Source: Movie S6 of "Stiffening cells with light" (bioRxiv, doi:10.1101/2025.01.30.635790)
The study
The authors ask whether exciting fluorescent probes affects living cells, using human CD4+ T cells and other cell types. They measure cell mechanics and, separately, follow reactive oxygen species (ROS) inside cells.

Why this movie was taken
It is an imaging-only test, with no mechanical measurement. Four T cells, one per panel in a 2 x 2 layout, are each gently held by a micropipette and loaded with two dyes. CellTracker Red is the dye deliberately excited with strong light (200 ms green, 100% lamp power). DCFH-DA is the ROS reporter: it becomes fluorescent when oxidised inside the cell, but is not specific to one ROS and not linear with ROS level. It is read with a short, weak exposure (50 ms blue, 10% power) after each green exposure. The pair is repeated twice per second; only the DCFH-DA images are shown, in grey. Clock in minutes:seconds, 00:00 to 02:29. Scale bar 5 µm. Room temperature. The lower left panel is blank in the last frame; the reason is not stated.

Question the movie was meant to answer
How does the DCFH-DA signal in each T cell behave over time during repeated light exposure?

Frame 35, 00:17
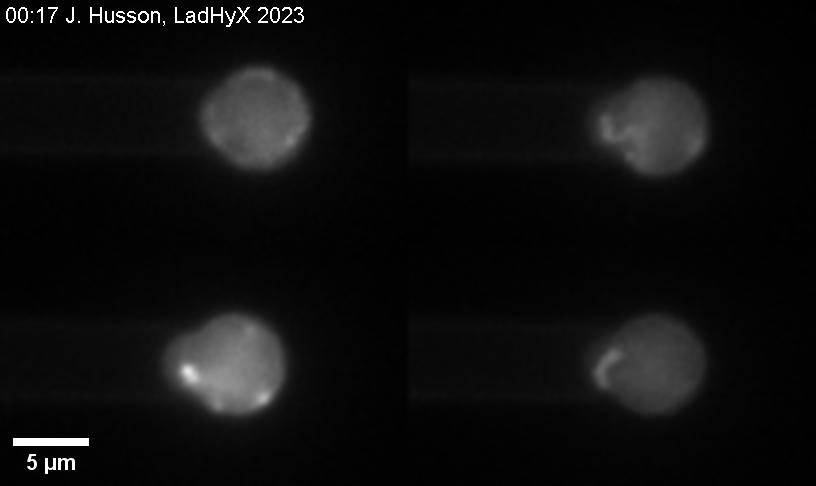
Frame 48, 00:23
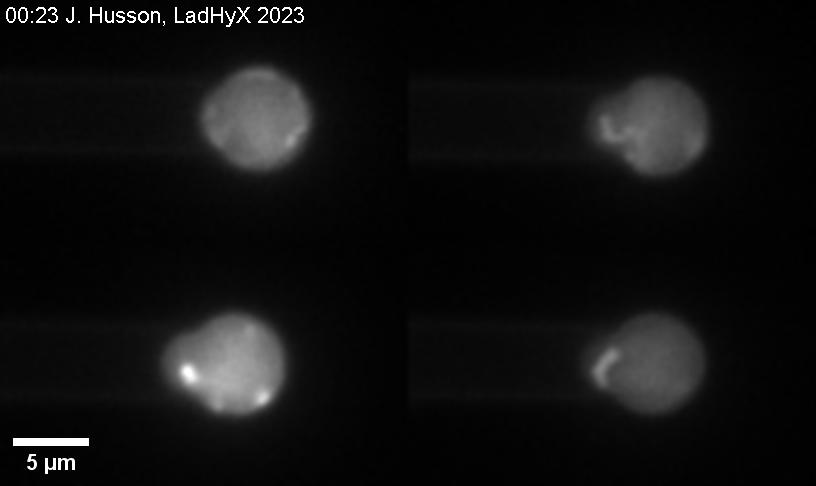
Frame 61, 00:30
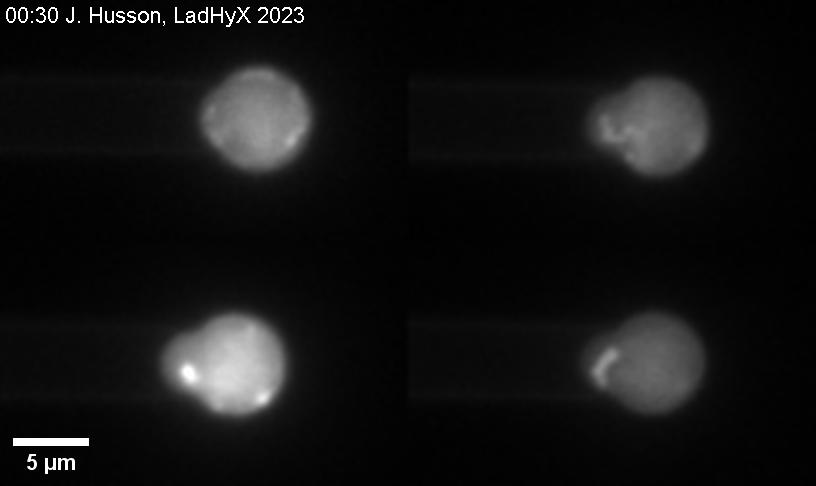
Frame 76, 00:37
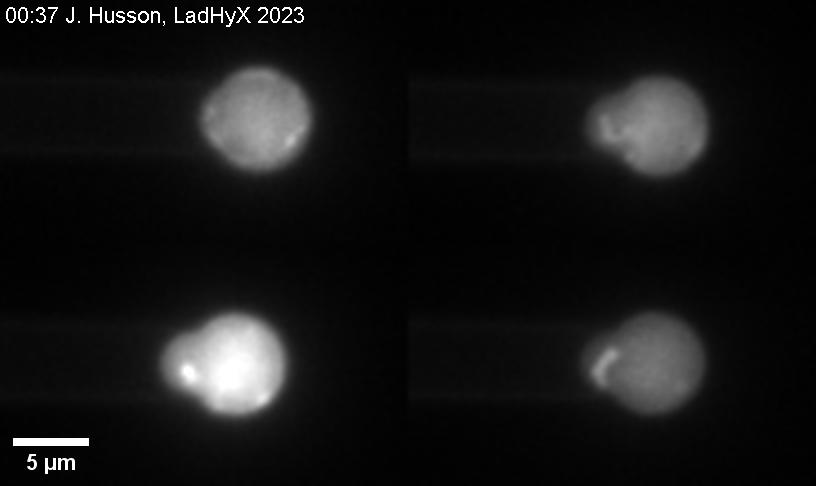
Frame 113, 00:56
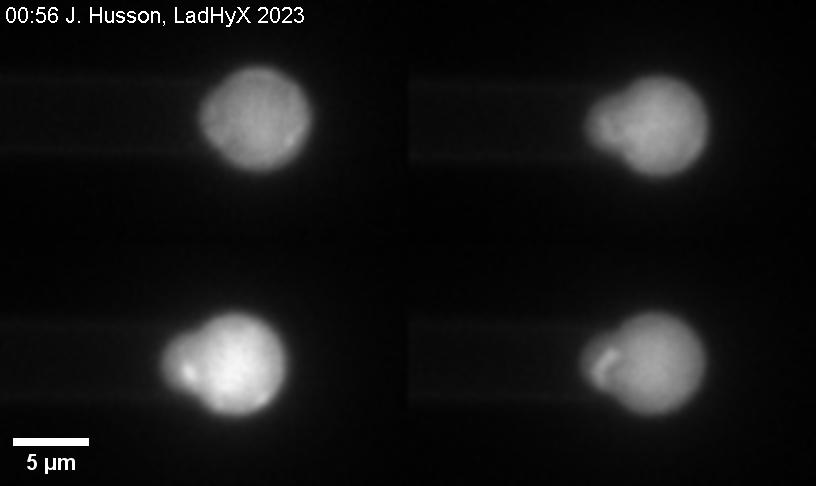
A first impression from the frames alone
Each cell has a second, faster phase of DCF formation at its own moment under unchanged light. Seen: DCF rises from the first dose and eases. It then accelerates at about 00:18 (upper left, mild), 00:26 (lower left), 00:32 (upper right) and 00:39 (lower right), with the rate about doubling in the last three. Known: a fixed dose acting on a bleaching sensitizer and a shrinking probe pool should only slow down. Inference: a cell-intrinsic threshold is crossed, such as glutathione or peroxiredoxin exhaustion, release of a catalyst such as cytochrome c or iron, or unquenching of DCF from acidic organelles. The cell-specific times argue against a lamp artefact. The background does not mention a two-phase response.

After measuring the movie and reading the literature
Delayed second burst of oxidation-dye signal in T cells
In four of four T cells in one movie, an oxidation-reporting dye brightened more and more slowly under steady pulsed light and then sped up again, at a different time in each cell; the cause was not tested, and four cells in a coarser companion movie did not show it.

Untested first: nothing in this movie varies an antioxidant, an organelle or the light schedule, and the CellTracker channel is not shown. What follows establishes an event, not its cause.

The event is real in 4 of 4 T cells. DCF forms at a falling rate, then faster again while the stated light schedule is unchanged. The acceleration is centred at 19, 27, 34 and 41 s (upper left, lower left, upper right, lower right), with rate ratios of 1.18, 1.84, 1.73 and 1.99; near-doubling therefore holds in 3 of 4. Frame noise is about 0.1 grey. Dim and bright pixels accelerate together, cell outlines hold still, and background and pipette regions show no matching step. Focus and lamp output were not measured.

The companion movie counts against generality. Movie S5, same dyes, shows no rebound in 4 of 4 cells. It is coarse, clipped and lit in 4-s blocks; the same binning would keep a clear rebound in two of the Movie S6 cells, a slight one in a third and none in the fourth.

A bleaching sensitiser with a dwindling probe should only slow. First-order self-sensitisation by DCF gives no rebound in any of the four fits. A scavenging reserve used up at a steady rate reproduces most of the curve, though residuals exceed noise in every cell. A sudden internal event fits one cell as well and three less well, with a less thorough search. A threshold of some kind is the best inference; its chemistry is open.

An organelle origin gets only weak support. Bright spots stop gaining contrast before the half-rise of the burst in 6 of 7 cases, but clearly before its start in only 3 of 7. The lower left spot is partly clipped, and the lower right spot accelerates with its cell.

The authors plot single-cell curves of this kind in Supplementary Figure 1. By eye, some cells linger and then rise abruptly, including cells without CellTracker and controls without green light; many do not. The text reports only a rise, a peak and a fall. The nearest opened paper found light-oxidised DCF whose slope steepened at seizure onset in neurons, and delayed photo-oxidative thresholds are known in heart cells. What remains new is a cell-specific kink under constant pulsed light in four T cells. Pausing the light before the kink, altering glutathione, chelating iron and blocking the mitochondrial pore would decide between causes.

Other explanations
1. Organelle permeabilisation (mitochondrial pore opening or lysosome rupture) releasing an oxidation catalyst. For: spots gain contrast early and then stop; neuronal precedent of mitochondrial before cytosolic DCF. Against: clear lead over the cell's rate minimum in only 3 of 7 spots; LL spot plateau is confounded by clipping; contrast falls anyway once the surround brightens; the LR spot itself accelerates about twofold (0.66 to 1.29 grey/s) and UR spots also accelerate; only the two LL spots slow through the burst. Organelle unidentified. 0.25; may coexist with scavenger exhaustion.
2. Redistribution of existing DCF from spots: spots are about 50-360 px against roughly 10,000-11,000 px per cell, too little signal unless strongly self-quenched. 0.05.
3. Autocatalysis by DCF alone: fits fail in 4 of 4, but only the first-order form was tried. 0.1.
4. Relief of quenching or energy transfer as CellTracker Red bleaches: expected gradual; late rises also plotted for cells without it (Supp. Fig. 1A, by eye). Not directly tested. 0.05.
5. Lamp or focus: stable outlines and cell-specific times argue against; lamp output and focus not measured. 0.05.
Remaining 0.1: something else.

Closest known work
Nearest opened: PMC7724199, neurons with H2DCF. Laser light steadily oxidises the probe; seizure onset steepens the slope, and mitochondrial signal precedes a homogeneous cytosolic rise; authors list permeability pores, iron and cytochrome c as candidates. Same: a steeper second phase under continued imaging light. Differs: the trigger is a seizure, not accumulated light. What is left as new: a sharp acceleration under unchanged pulsed light, at a cell-specific time, in 4 of 4 human T cells of one movie.
PMC2813265 (opened): heart cells; abrupt whole-cell mitochondrial depolarisation after a considerable delay following a laser flash, once about 60% of mitochondria reach a ROS threshold. Same: delayed photo-oxidative threshold. Differs: membrane potential, travelling waves, heart cells.
PMC9146742 (opened): model of light-stressed TMRM pore opening. Same: dye as light-driven ROS source. Differs: no DCF burst.
Zorov 2000 (PMC2193401) and 2014 (PMC4101632): unavailable. PMC7954804: search abstract only, cell-free autocatalytic photo-oxidation of Amplex Red.

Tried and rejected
Rejected by measurement: tone-curve artefact, duplicated frames, frame-97 glitch, cell motion, first-order autocatalysis, a common DCF level at onset. Results against my reading: no rebound in 4 of 4 Movie S5 cells; titration fit leaves residuals above noise in 4 of 4; spot lead clear in only 3 of 7; LR spot accelerates with its cell, so my earlier statement that the burst is nearly absent at the LR spot is withdrawn; LL spot clipped early. Not run: focus metric, digitised supplementary traces, multi-start event fit, second-order autocatalysis. Not possible here: pausing light, antioxidant or chelator change, CellTracker trace. First spot-tracking script failed on LL and was redone.

